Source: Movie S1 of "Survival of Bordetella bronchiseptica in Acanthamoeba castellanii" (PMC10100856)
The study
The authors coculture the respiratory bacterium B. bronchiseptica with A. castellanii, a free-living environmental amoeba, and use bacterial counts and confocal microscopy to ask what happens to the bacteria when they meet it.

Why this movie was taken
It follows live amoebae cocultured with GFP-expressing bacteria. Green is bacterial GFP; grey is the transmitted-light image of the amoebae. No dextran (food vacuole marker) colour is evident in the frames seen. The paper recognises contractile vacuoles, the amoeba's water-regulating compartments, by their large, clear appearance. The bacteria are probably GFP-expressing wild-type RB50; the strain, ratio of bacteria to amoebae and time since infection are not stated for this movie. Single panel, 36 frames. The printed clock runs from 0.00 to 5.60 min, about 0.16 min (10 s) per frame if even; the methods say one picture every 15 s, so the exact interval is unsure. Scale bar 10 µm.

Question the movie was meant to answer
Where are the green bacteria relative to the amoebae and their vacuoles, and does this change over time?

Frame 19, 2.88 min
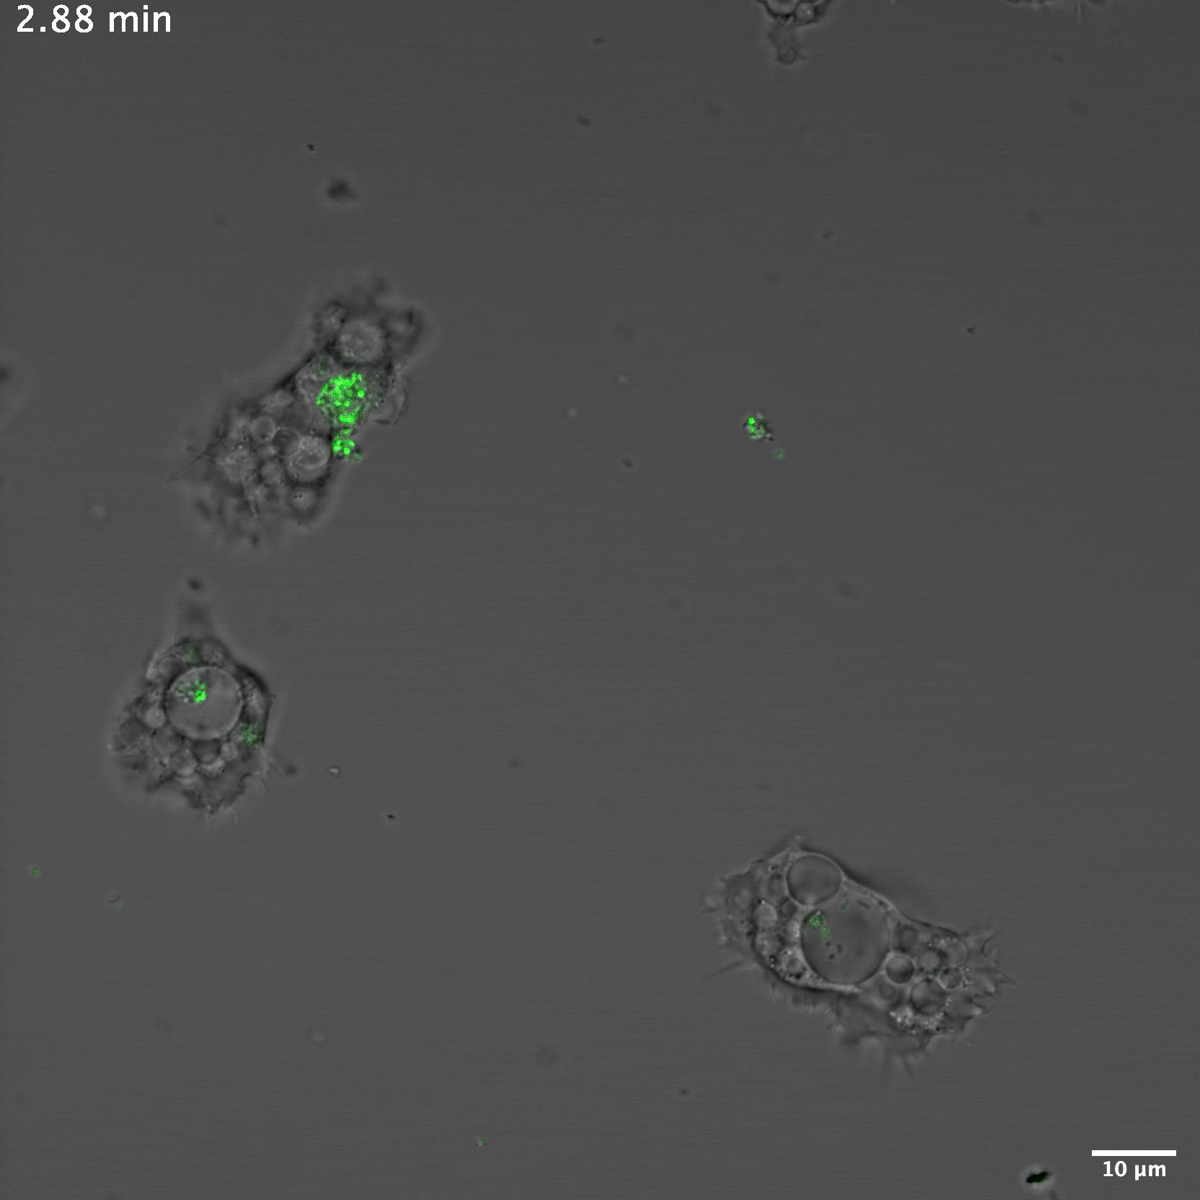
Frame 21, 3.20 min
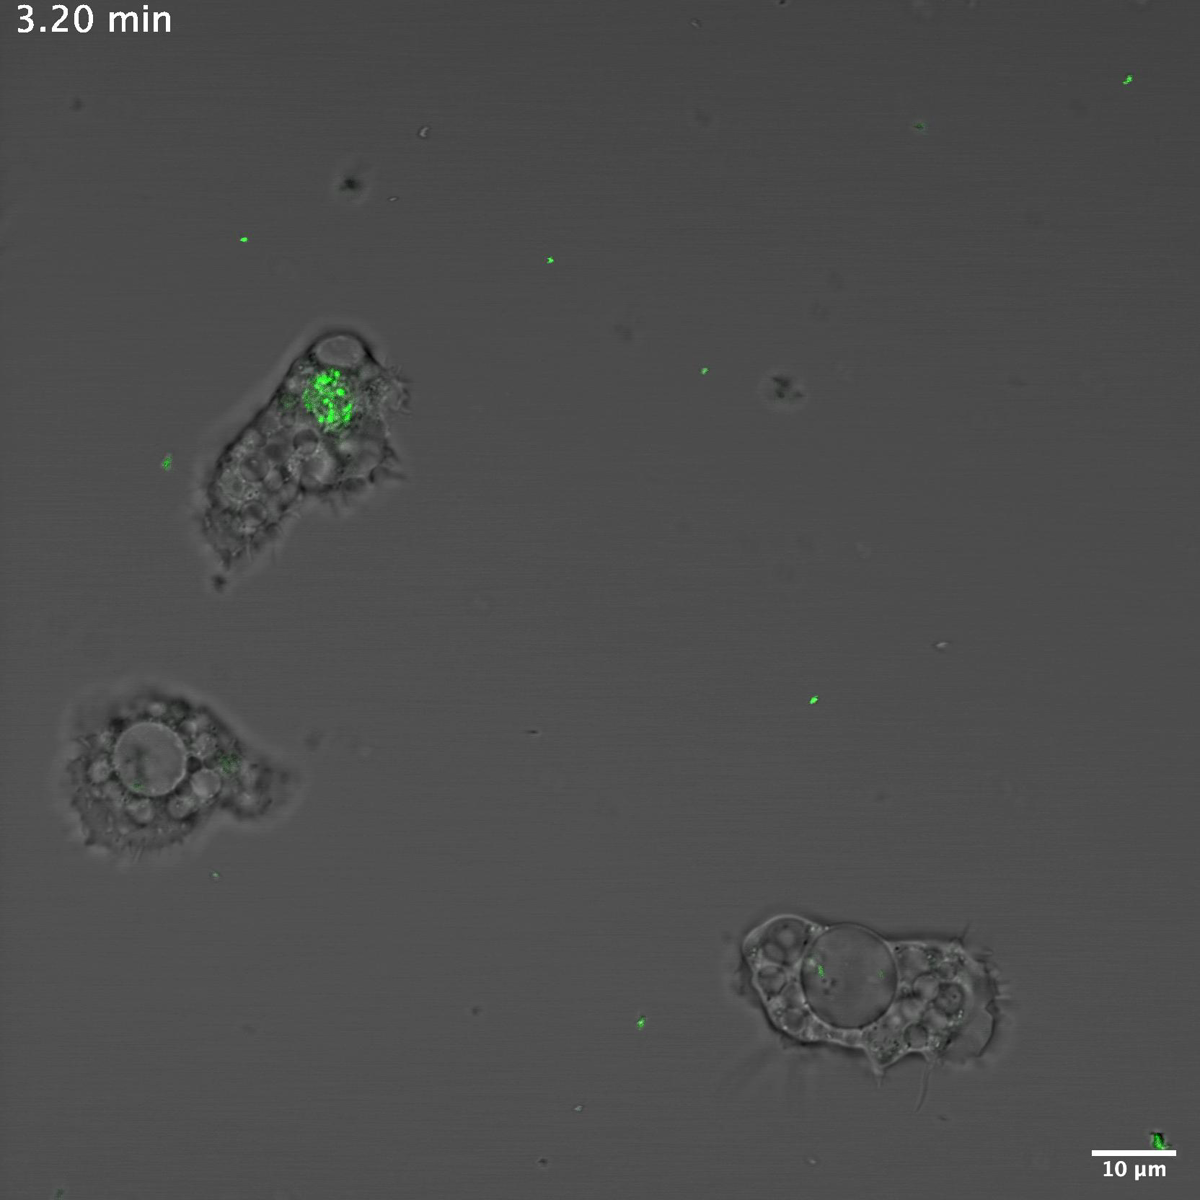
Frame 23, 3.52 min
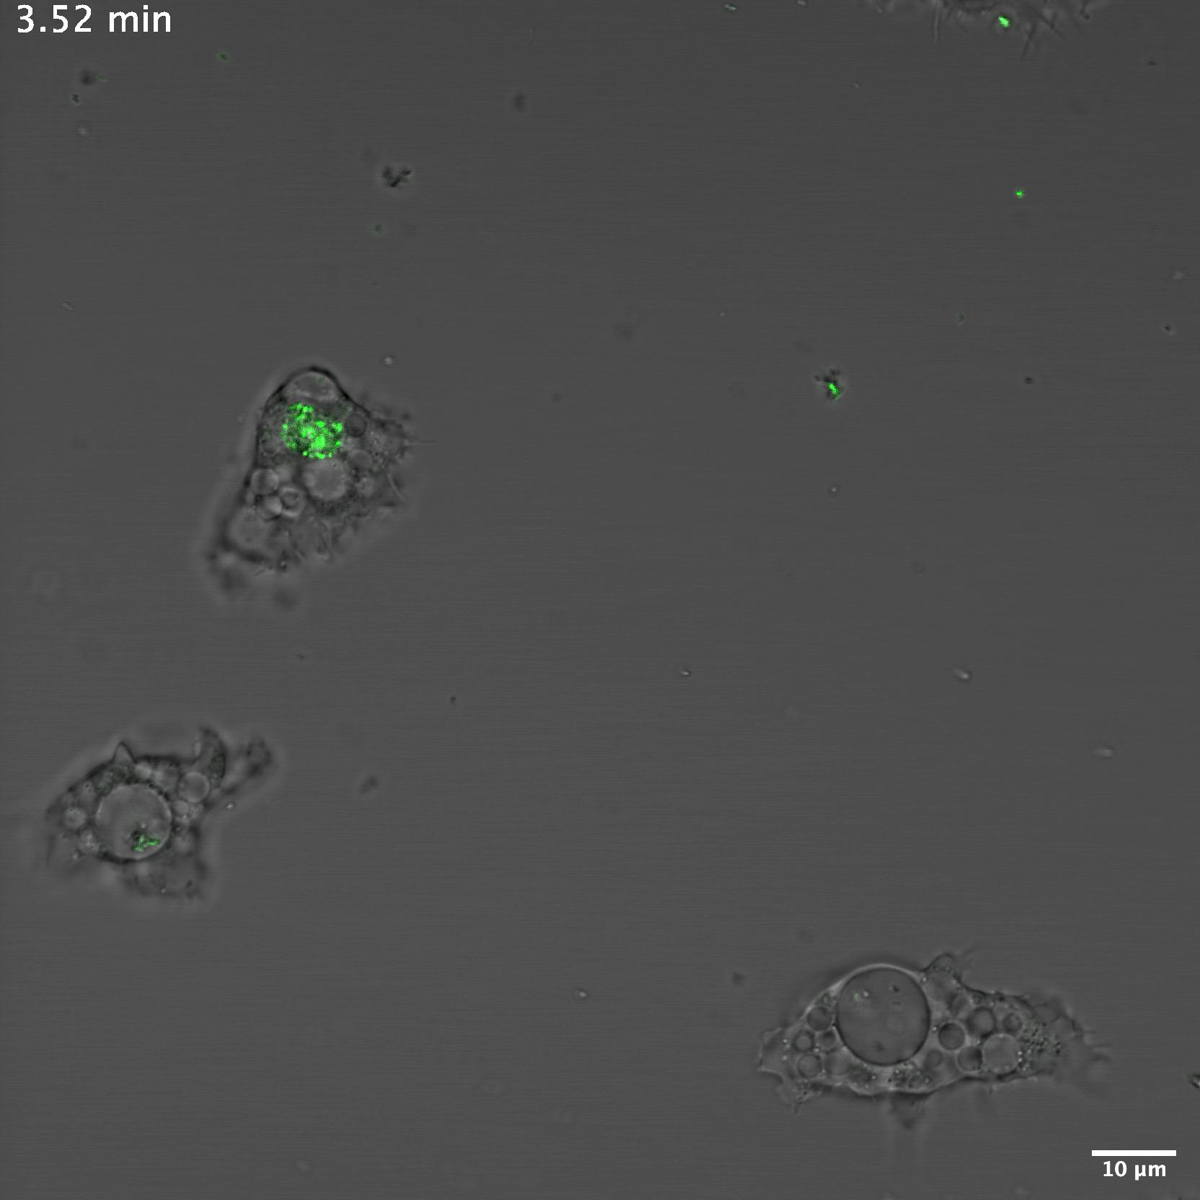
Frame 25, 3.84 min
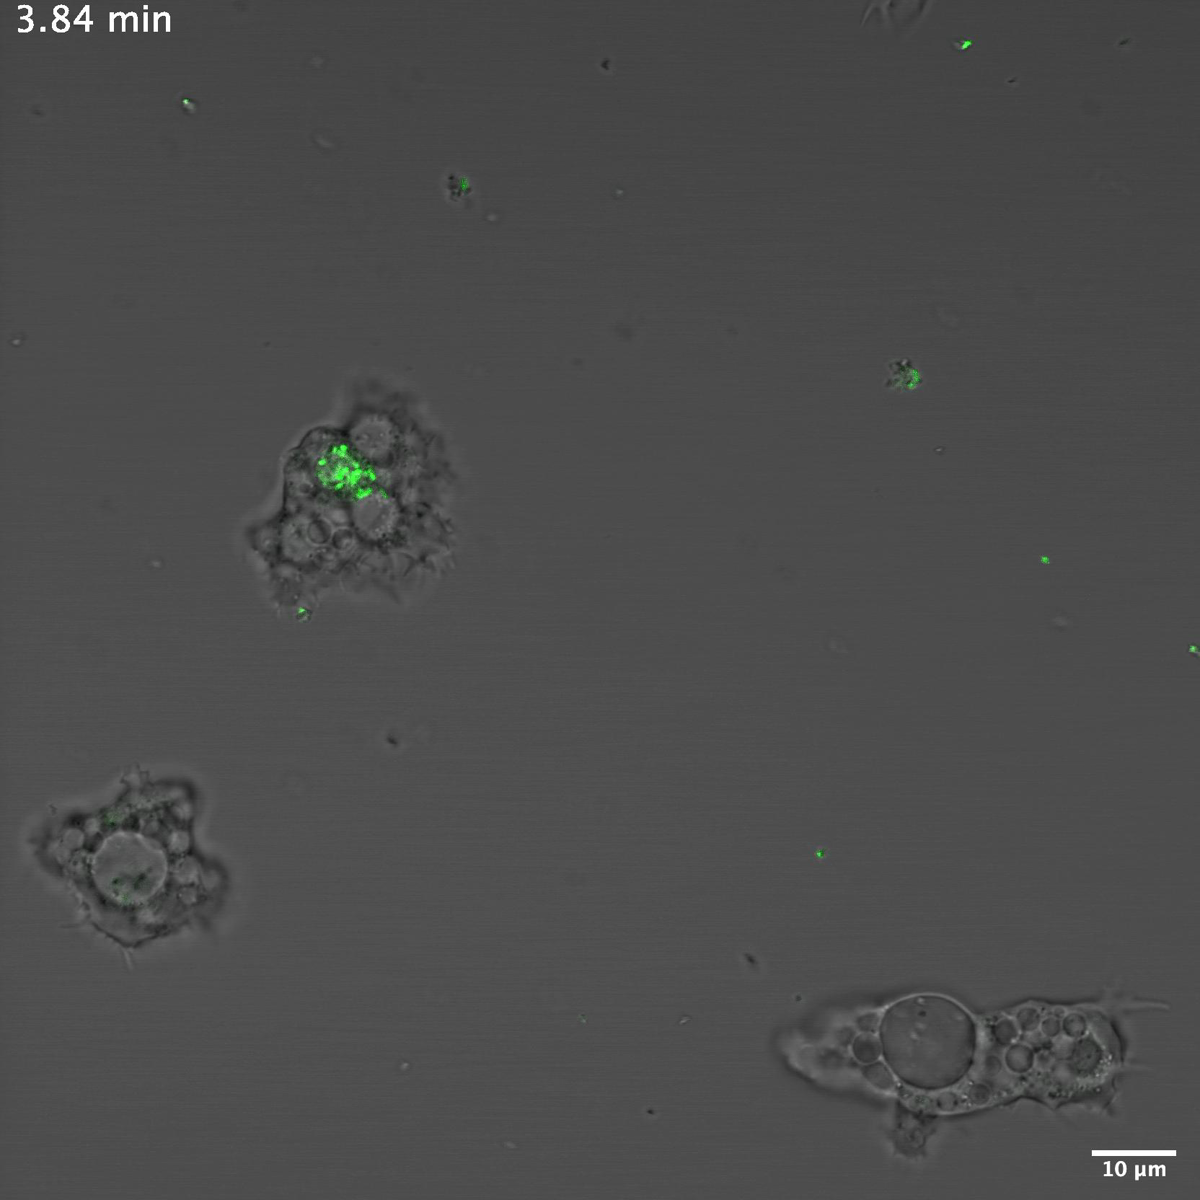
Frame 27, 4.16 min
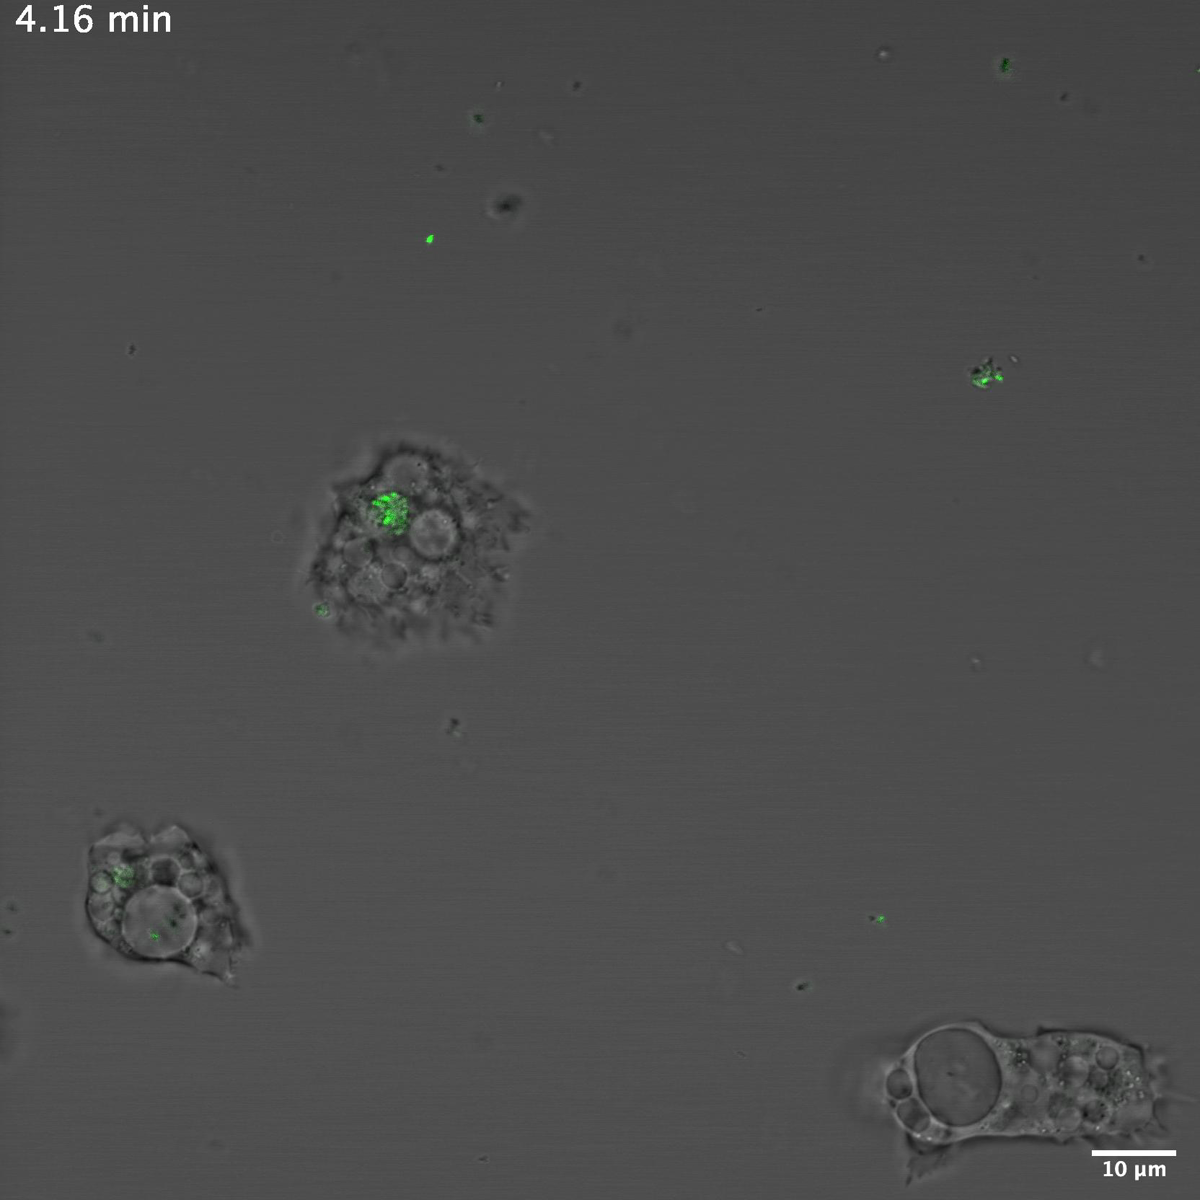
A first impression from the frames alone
Both the abortive and the completed exit occur at the trailing side, on different faces of the cell. Seen: at 2.72-3.04 min bacteria bulge out on the side away from the spiny front. The cell then turns, and at 4.32-4.48 min bacteria leave from a different face, which is again opposite the new front. Travel also looks faster from about 3.84 min, before exit (rough reading). Established: crawling amoebae contract at the rear and many egest waste there. Inference: exit may depend on where rear contraction meets the compartment, so cell polarity rather than bacterial timing could set the moment.

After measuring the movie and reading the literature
Amoeba drops bacteria behind it, after false start
In one crawling amoeba, a bacteria-packed compartment stayed in the rear half as the cell turned; bacteria first bulged out at one flank, were covered again as the cell edge spread over that spot, and about 1.5 minutes later left from the new rear.

Everything here comes from one amoeba with one failed and one completed exit. No actin or myosin was imaged, no contraction was blocked and no second movie exists, so cause is untested.

The amoeba carries most of its green Bordetella as one packed mass. The first reader noted that both exits happen at the back of the crawling cell, on different faces, and proposed that polarity sets the moment of exit.

Both events are there. At frame 17 bacteria cross the cell edge; by 18-20 a plug of 5-9 µm2 stands outside, in transmitted light as well as GFP. By frame 21 it is covered. From frames 27-29 the whole mass leaves as a cohesive column, 159-176 degrees from the direction of travel. The column starts out of focus, so its bearing is a projection.

Only one of the two exits is squarely rear. The plug appears at 107-126 degrees, but in frames 18-20 it lies 59-88 degrees from travel, a flank. It is rearward only against the earlier heading. The edge beside it stood nearly still for three frames, then advanced 3.4 µm between 20 and 21; only 5% of the outline moved out 2.5 µm or more in that step. A protrusion therefore covered the plug. But the plug had kept growing through the first three frames of the turn, and the protrusion was a side lobe rather than the established front. Whether the plug was withdrawn or engulfed again cannot be seen.

The mass stayed in the rear half in 27 of 27 frames before exit, and followed a swing in heading by 2-3 frames. Beyond about 39 degrees of whole-cell rotation, the exit site moved about 92 degrees (54-132; hand-read landmarks), so the face differs.

This fits polarity biasing the place of exit. It does not support polarity or rear contraction setting the time: the mass sat at the rear for over four minutes, and a neighbour without mass exit moved as fast. A mass trailing passively would give the same positions. In the lower-left cell the bacteria-bearing vacuole was not held at the rear.

The paper prints the completed exit and cautiously attributes it to water expulsion; its panels jump from 1.60 to 4.00 min and omit the false start. Its other images of bacteria in vacuoles that I viewed show no exit. By eye a clear vacuole beside the mass persists through exit. Rear discharge of the contractile vacuole is known in Dictyostelium. What is left as new is one bacterial example in Acanthamoeba and one exit covered again during a turn.

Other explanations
1. Passive lag: the mass trails cytoplasmic flow and opens wherever it meets the membrane. For: 2-3 frame delay; particle motion in A. castellanii depends on locomotion and myosin II. Against: nothing here. About 0.35; it explains the positions without rear contraction.
2. Chance. For: 1 cell, 2 exits, only 1 squarely rear; neighbouring frames not independent (circular shifts give mean cosine -0.87 at small shifts, about -0.3 at large). About 0.2.
3. Ordinary egestion from a food vacuole, not a contractile vacuole. For: from frame 5 the mass is a packed granular body beside separate clear vacuoles, somewhat like the granular giant food vacuoles of Fig. 3F. Against: such location is rare for wild type (about 2% of cells against about 18% in contractile vacuoles, read from Fig. 3D), and frames 1-4 put bacteria by or in a large clear vacuole. No dextran in the movie, so undecided. It changes the organelle, not the geometry.
4. Water discharge (the paper's 'probably'). For: frames 1-4. Against: the adjacent clear vacuole seems by eye to persist through exit; automatic radius measurement was unreliable, so this is visual only. About 0.3 as trigger.
5. Bulge as focus or overlap artefact. Against: sharp texture outside the edge at 18-19. About 0.05.
6. Plug re-engulfed rather than withdrawn: lamella rises at 19-21. Not separable without a membrane label.
Rivals 2-6 address different parts and do not sum to one.

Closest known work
Nearest: PMC9344532 (opened, review). Contractile vacuole of Dictyostelium redistributes to and discharges at the rear of migrating cells. Same: rear bias. Differs: other amoeba, no bacteria, no interrupted discharge.
PMC10100856 (source, opened in passages): same exit event; no polarity, no false start.
PMC5155589 (opened): A. castellanii particle motion and myosin II; cites myosin I at the rear edge and myosin IC on the contractile vacuole. No egestion in the passages read.
PMC2920849 (opened): actin flashes oppose Cryptococcus expulsion from macrophages. Same: host actin can hold back a non-lytic exit. Differs: cage round the phagosome, no link to turning.
PMC5900056 (opened): Cryptococcus leaves Dictyostelium by exocytosis and vomocytosis; exit direction not in the passages returned.
PMC6110790 (opened): Vibrio cholerae in the A. castellanii contractile vacuole leaves by encystation and lysis; also notes phagosomal exocytosis.
PMC7262877 (abstract only): copine A and contractile vacuole exocytosis in Dictyostelium.
Left as new: one example in Acanthamoeba with live bacteria, and one partial exit covered again during a turn.

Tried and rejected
Speed-up as trigger: not specific. 'Abortive exit at the trailing side': corrected to a flank. Plug covered by the established new front: narrowed to a side lobe, since the plug was 73-88 degrees off heading at frame 20. Face change as pure whole-cell rotation: rejected; about 92 of about 131 degrees remain. Rear vacuole as a general rule: not supported in the lower-left cell, although the largest vacuole of the right-hand cell lay 156-179 degrees from travel in frames 19-24. Adjacent vacuole radius through exit: circle detection unstable (1.7-2.9 µm, weak scores), so its persistence is by eye. Circle detection in other cells was noisy in early frames and not used there. The a check outline included expelled bacteria after frame 28 and was cut before measuring.

